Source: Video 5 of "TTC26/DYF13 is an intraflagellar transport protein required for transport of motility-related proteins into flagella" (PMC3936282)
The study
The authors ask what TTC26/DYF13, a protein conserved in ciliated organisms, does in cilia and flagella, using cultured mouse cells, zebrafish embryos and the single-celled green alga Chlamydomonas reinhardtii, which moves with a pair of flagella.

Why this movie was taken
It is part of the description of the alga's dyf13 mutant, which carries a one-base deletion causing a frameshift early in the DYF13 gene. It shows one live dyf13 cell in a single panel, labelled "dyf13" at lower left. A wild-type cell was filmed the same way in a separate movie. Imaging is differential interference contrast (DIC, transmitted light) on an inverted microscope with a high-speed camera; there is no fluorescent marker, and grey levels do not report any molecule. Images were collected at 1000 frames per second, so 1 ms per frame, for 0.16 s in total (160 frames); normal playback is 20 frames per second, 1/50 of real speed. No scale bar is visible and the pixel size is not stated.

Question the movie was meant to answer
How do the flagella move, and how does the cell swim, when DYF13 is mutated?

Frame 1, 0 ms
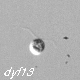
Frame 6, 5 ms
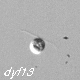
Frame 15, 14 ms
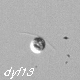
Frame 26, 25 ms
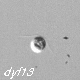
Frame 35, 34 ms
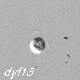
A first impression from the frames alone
The beat is slowed unevenly: a fast start, then a crawling effective stroke, with recovery much less affected. In the frames, each effective stroke whose onset is seen opens at about 5-7° per ms (40-45, 91-96 and 133-138 ms). Within about 8 ms it drops to about 1-3° per ms, and an effective stroke takes about 30-33 ms. Recovery takes only about 11-12 ms outside the lapse. The wild-type comparison in the notes implies the effective stroke is slowed about threefold and recovery about 1.5-fold. From other work, loss of outer dynein arms lowers beat frequency to roughly this range, but it is usually described by frequency rather than by unequal phases. Inference: sliding in one bend direction may be underpowered, or switching out of the effective stroke may be delayed. Either could arise from uneven delivery or anchoring of dyneins or their regulators, and the pattern may be a more specific fingerprint than low frequency.

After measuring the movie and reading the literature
Mutant alga's power stroke starts, then creeps
In one filmed alga lacking DYF13, all four power strokes slow to a creep partway through and the two measured in full last about 2.5-3 times as long as in the one filmed wild-type cell, while two of three return strokes are only about 1.5 times longer and the third, when the flagella fell out of step, is about 2.5 times longer.

The tests that would establish cause were not possible: there is one dyf13 cell, one wild-type cell, and no other slow mutant filmed the same way. One measurement also goes partly against the reading, and comes first. Of the mutant's three recovery strokes, two are slowed about 1.5-1.6-fold, but the third, during a coordination lapse at 73-93 ms, is slowed about 2.5-fold, as much as the effective stroke. With it included the mean forward/backward ratio is about 2.0, against 1.4 in wild type, and heavy smoothing removes the difference. 'Recovery is much less affected' therefore holds in 2 of 3 recoveries.

The stronger result is the shape of the effective stroke. Chlamydomonas sweeps two flagella backward to swim, then draws them forward bent. Polar kymographs show that in 4 of 4 effective strokes the clearer mutant flagellum opens at 2.3-4.7 degrees per ms and then creeps at about 1 degree per ms until it reverses; the other flagellum does the same in 3 of 3 tracked strokes, one marginally. Wild-type flagella sweep at 11.7 ± 1.9 degrees per ms, and 5 of 6 tracked strokes do not slow. Body speed falls too, in 3 of 3 mutant strokes, although wild-type body speed also dips at the end. The shape survived re-centring on the flagellar base in 2 of 3 strokes; the third could not be tracked. The start is 'fast' only for this mutant: it is about 0.2-0.4 of wild-type speed.

By body turning points, the two complete effective strokes last 33.5 and 26.2 ms, against 10.7 ± 0.2 ms in wild type.

A plausible cause comes from the paper: inner-arm dyneins a, f and g fall by about half, outer arms are unchanged, and centrin, tektin, FAP59 and PF2 are reduced. Weak sliding, late switching, or both would fit. The movie separates none of these and says nothing about uneven dynein anchoring. Shorter flagella alone are unlikely, since short wild-type flagella beat faster. The cell's roughly 22 Hz is within the paper's mutant range.

Selective lengthening of the effective stroke is already known in tracheal cilia at low pH (136 against 44 ms, recovery constant). What is left as new is the fast-then-creeping stroke in a living algal IFT mutant, in one cell. The source paper gives frequency and speed; I found no phase timing in it. It is a real kinematic detail, probably a new case of a known kind, of modest interest until repeated in more dyf13 cells and compared with outer- and inner-arm mutants.

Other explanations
1. Generic low-power beating (about 30%): any slow beat may lose its time at the end of the effective stroke. For: tracheal cilia at low pH lengthen only the effective stroke. Not excluded; no other slow Chlamydomonas mutant was available. It would remove specificity and overlaps the best explanation.

2. Single-cell or handling effect (about 15%): surface drag, stress, a poor cell. For: n=1, and a coordination lapse at 73-93 ms. Against: about 22 Hz falls within the paper's 25.9 ± 6.1 Hz; the crawl recurs in 4 of 4 strokes.

3. Projection, tracking or smoothing (about 5%): out-of-plane tilt, body-centre geometry, filter choice. Against: two flagella and body speed agree; base-centred angles give the same shape in 2 of 3 strokes (3.5 to 0.8, 3.3 to 1.5 deg/ms). For: the base-centred track failed on the third (42-72 ms, locked to the body edge), the near-base ring failed in all, and the phase ratio depends on smoothing.

4. Shorter flagella alone: disfavoured; regenerating short wild-type flagella beat faster (57.6 Hz), but their phase ratio was not given.

5. Frame timing or splice artefact: no sign.

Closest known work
Nearest: PMC11312401 (opened): isolated mouse tracheal cilia; effective stroke 136 ms at pH 7.0 against 44 ms at 7.4, recovery constant at 37-40 ms. Same: selective lengthening of the effective stroke. Left as new: a living Chlamydomonas IFT mutant and the fast-then-creeping profile within the stroke, in one cell.

PMC11656769 (opened): Chlamydomonas ic97, bop5, ida1; frequency 45-55 against 71 Hz, smaller amplitude in bop5/ida1, miscoordination. Overlapping dynein f/I1 defect; no phase durations in the passages read.

PMC7987202 (opened): Tetrahymena Ccdc113/96 knockouts; reduced amplitude and frequency, delayed curvature shift in recovery, the opposite phase.

PMC6208767 (opened): Tetrahymena Fap43/44 and I1 dynein; reduced extent, both strokes incomplete.

PMC7444499 (opened): Chlamydomonas fap57; altered waveform, unchanged frequency; no durations in passages read.

PMC7616081 (opened): wild-type waveform noise peaks at power/recovery transitions.

PMC5349678 (opened): oda3-6, slow and jerky; no phase timing. PMC11244163 and PMC10966395 (opened): nothing on stroke timing. Classical oda/ida waveform papers were not returned by the search and remain untested.

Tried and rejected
Splice or repeated frames: no sign. Constant-speed sweep: rejected for the mutant, adequate for 5 of 6 tracked wild-type strokes. Smoothing and drift: mutant durations stay stable, wild-type durations do not; the mutant ratio exceeds wild type at light or no smoothing and after drift removal, but not at sigma 3. Dropping the lapse recovery: no longer done silently; results are given with and without it. Base-centred tracking: 2 of 3 strokes usable, near-base ring unusable. Flagellum-based recovery durations were not quantified; the kymograph is too faint there. Small ripples in mutant body velocity probably reflect pixel-locking and are not interpreted. A gain-boosted view was saturated.

